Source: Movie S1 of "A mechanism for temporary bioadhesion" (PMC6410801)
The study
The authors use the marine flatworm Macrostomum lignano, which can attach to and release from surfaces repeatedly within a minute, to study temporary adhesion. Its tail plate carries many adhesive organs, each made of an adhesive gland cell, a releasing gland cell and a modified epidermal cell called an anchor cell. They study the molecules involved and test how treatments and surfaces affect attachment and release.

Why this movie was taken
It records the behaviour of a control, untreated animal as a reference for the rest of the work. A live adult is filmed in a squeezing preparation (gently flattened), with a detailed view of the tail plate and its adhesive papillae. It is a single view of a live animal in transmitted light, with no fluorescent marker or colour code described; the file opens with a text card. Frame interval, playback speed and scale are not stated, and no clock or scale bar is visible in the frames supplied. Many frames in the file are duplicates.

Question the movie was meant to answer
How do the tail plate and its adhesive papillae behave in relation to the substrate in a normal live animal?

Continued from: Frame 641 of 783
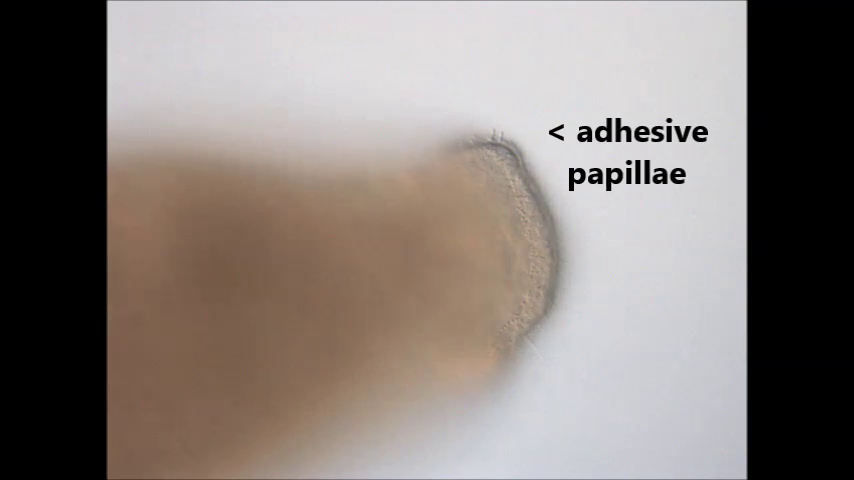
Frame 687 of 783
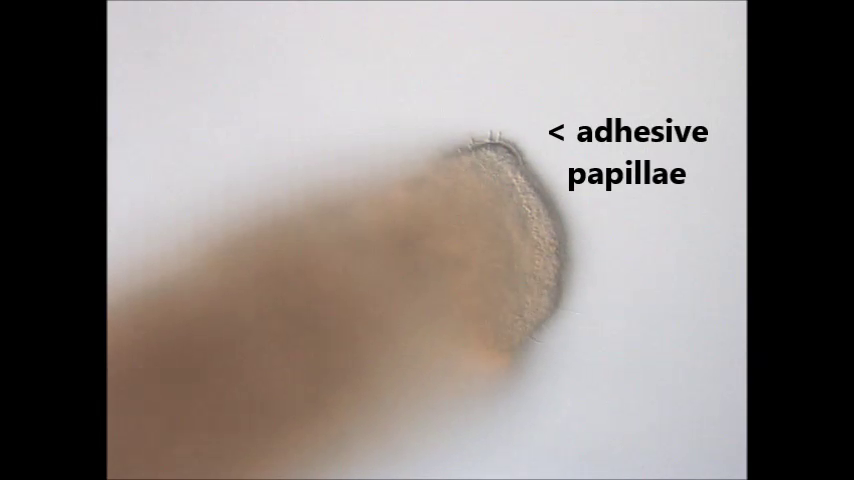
The worm pushes its trunk further into the tail plate, then slims and swings toward the less settled side, again around a rear end that stays put. The trunk swells first and its dark internal tissue slides tailward, probably as longitudinal muscles contract. The swing then gathers speed late in the interval, as expected if those muscles shorten mainly on the less settled side.

The plate follows this push. Its rear rim bulges tailward until mid-interval, then subsides most of the way as the trunk thins, while the better-held corner makes a smaller shift and returns. That return fits elastic strain more than sliding papillae. The better-held side now lies on the outside of the bend, yet its paired rods, probably attached papillae, are not dragged along, so their anchor cells probably resist the pull, though flattening may help.

At the opposite corner, papillae blur and a curved crease forms during the bulge. The crease fades as the trunk slims and some papillae partly reappear; the outermost remain obscured. Reversible folding, tilt or covering by the trunk remains likelier than release, and no recoil is seen.

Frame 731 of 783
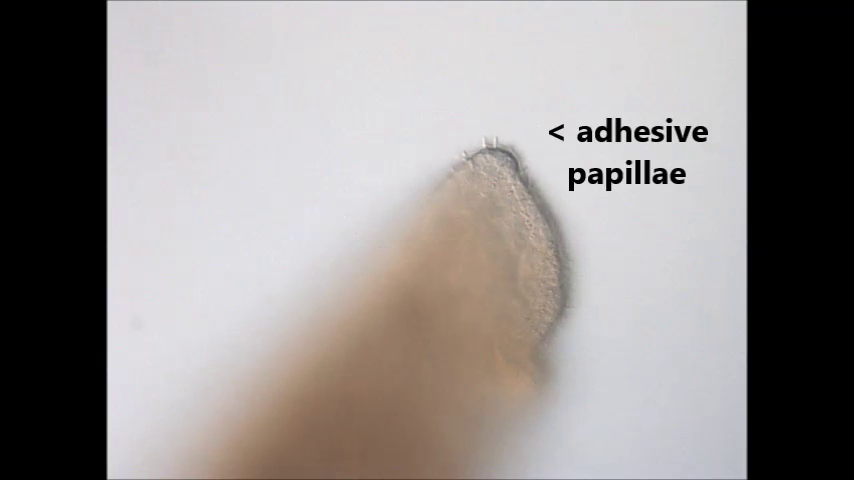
The worm slims its trunk, then swings and thickens it toward the less settled side, while most of its tail plate keeps its place. The slimming comes first and bends the waist, probably as circular muscles squeeze. Longitudinal muscles on that side probably then pull harder, and the swing speeds up late in the interval.

The less settled corner follows these phases. Its papillae sharpen again while the trunk is slim, so they had not been lost. They blur once more as the trunk returns over them, and by the end the soft tissue there is pushed tailward, leaving a notch like the earlier one. That repetition favours tilt or covering by the trunk over progressive peeling, though a brief local loss of contact remains possible.

On the outside of the bend, the better-held corner is drawn to a narrow peak carrying the paired rods, and the margin sags inward between them and a third rod on the outer arm. The rods shift only slightly while the trunk is hauled away, and a margin pulled taut between separate points is what tissue hanging from a few attached papillae should look like. Flattening may help, but would not explain that scalloped edge. The plate neither recoils nor releases as a whole.

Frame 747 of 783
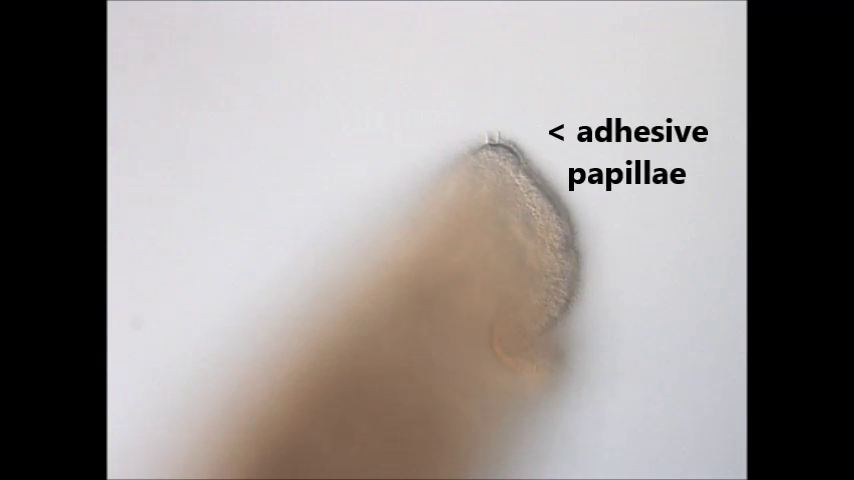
The worm presses its trunk farther into the tail plate, and the plate bows and folds instead of moving off as a unit. The trunk thickens gradually over the front of the plate, probably as longitudinal muscles keep contracting and push body contents tailward, leaving a narrower crescent of papillae in view. The rear rim bulges steadily tailward, while the paired rods at the better-held corner shift only slightly and a speck beside the animal stays put, so this is real deformation.

The rear papilla band bows with the rim, so its papillae are less fixed than the paired rods, which are probably attached papillae seen from the side. Stretchy tissue around held anchor cells could allow this, but rear papillae may simply not be glued at this moment. At the less settled corner the notch deepens and a curved crease sharpens early, like those that formed and smoothed out in earlier swells; it is probably tissue buckling against the push, and some papillae there may have lifted. On the outer arm, a third rod ahead of the pair fades under advancing blurred tissue, more likely hidden than released, though release of that one papilla cannot be excluded. The band stays continuous, without recoil.

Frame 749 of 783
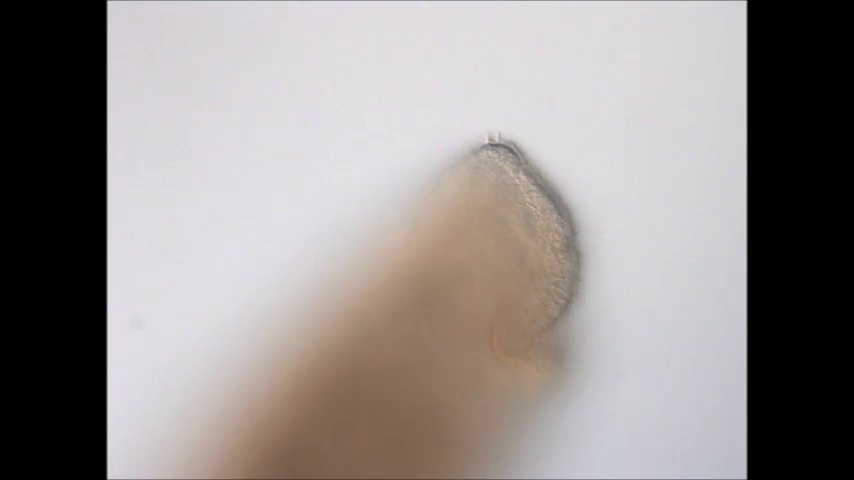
The worm holds its tail plate in the same bowed, folded shape, with no clear biological change over this very brief interval. The trunk still lies against the plate, the rear rim keeps its bulge, and the notch and curved crease at the less settled corner neither deepen nor relax.

The papilla band keeps its outline and texture from the better-held corner round the rear, and the paired projections stay in place, so the earlier bowing has at least paused without papillae sliding further or springing free. Sustained muscle tone is probably balanced by stretched tissue and by attachment at the anchor cells, with flattening perhaps helping. So short a pause cannot separate strong bonds from a push that has simply stopped growing, and it does not settle whether papillae at the folded corner remain attached.

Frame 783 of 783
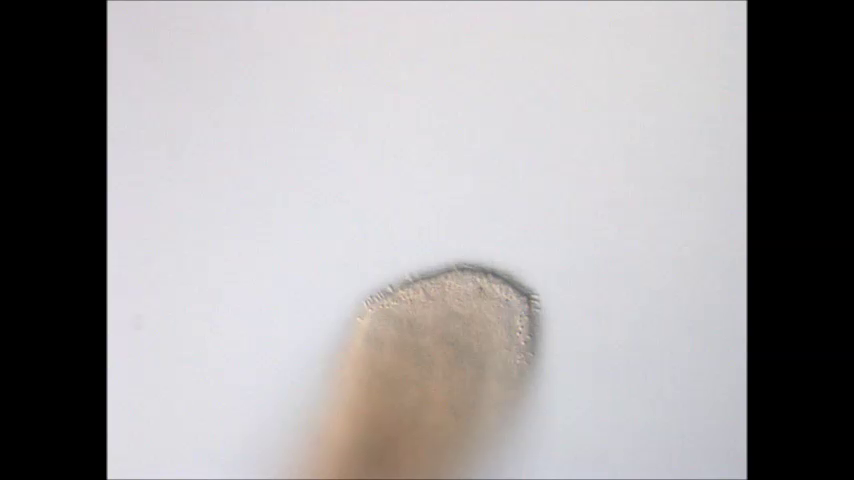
The worm now lets go: its tail plate leaves the spot it had held throughout and slides headward, while the speck beside the animal stays put. The plate holds briefly with the paired rods still standing at the better-held corner. Then both rods vanish from their place together within a step of two frames, and that corner pulls inward while the rear rim has barely moved. This is probably the drawn-out papillae coming off the glass. The whole rim follows at once, as expected if this corner carried most of the hold. The fold at the opposite corner opens and papillae reappear there, so they were not lost. Longitudinal muscles probably pull and stored strain relaxes; releasing glands may have weakened the bonds, but their secretion cannot be seen, and neither can any footprint.

The freed plate narrows and rounds up, its slide slows, and it then fans out quickly. Papillae sharpen along both arms as bumps and short rods, as if the rim is being pressed to the glass again; renewed gluing is possible but untested. Because the plate moves readily in the same preparation, flattening alone is now a weaker explanation for its earlier hold.

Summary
*Macrostomum lignano* holds a surface with small adhesive organs along its tail-plate rim. In the study's model, glands secrete glue through anchor cells, and a second gland's product undoes the bond; neither secretion is visible here. No clock is shown, so times are frame numbers. The plate is already spread when the animal appears (121). From 163 to 731 the trunk repeatedly lengthens, shortens and swings, probably through opposing longitudinal and circular muscles. The plate strains with it: the rear rim bulges tailward and returns (311, 381, 470, 669), and one corner blurs, notches and creases, then recovers. The steadiest part is the opposite corner, where two short rods, marked by the authors' label from 375, keep their spacing and nearly their place. They are probably adhesive papillae drawn out while attached. In the last contraction the rim bows and the less settled corner folds (747). Between 757 and 759 the two rods vanish, that corner pulls in, and the whole plate then slides headward. It narrows, then fans out with sharp papillae, perhaps pressing down again.

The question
A normal tail plate stays put while the trunk works against it, gives under load and springs back, then leaves quickly and spreads again. The movie answers this partly. Frames 179, 463 and 641 show the holding phase. The interval 749–783 shows release: the plate moves while a speck beside the animal stays put. That mobility makes flattening alone a weak explanation for the hold. The first attachment is missed, and glue and footprints cannot be seen. The loss of the paired rods at 757–759 is the closest view of single papillae letting go, but their tips are not seen leaving the glass. Renewed attachment at 783 is suggested by the spread rim but not tested by a pull.

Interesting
First, a few papillae may hold the whole plate. Two rods stay near one spot while the rest of the band shifts, the margin is drawn taut around them (731), and the plate leaves as soon as they are gone. Other work saw only a few organs used per attachment (PMC4016567), and the study's film of organs used sequentially marks similar rods. I am fairly sure of the order, less that no other papilla was bonded. Labelled glue, to reveal footprints after such a release, could count the organs used.

Second, the worm pushes its trunk into the plate, bowing and folding it, just before release. This may store strain or tilt papillae off the glass. Confidence is low, because similar bulges and folds (381, 669) brought no release. Comparing pushes that do and do not precede release, using force-sensing substrates, would help.

Third, two kinds of projection stand at the rim. The short rods are probably papillae seen from the side. The longer, thinner hair at the opposite corner is probably a sensory cilium, since long sensory cilia are known at the caudal tip (PMC2717932); whether it reports contact is a guess. Electron microscopy and cilia or anchor-cell labelling could confirm both, and local ablation could test a sensory role.

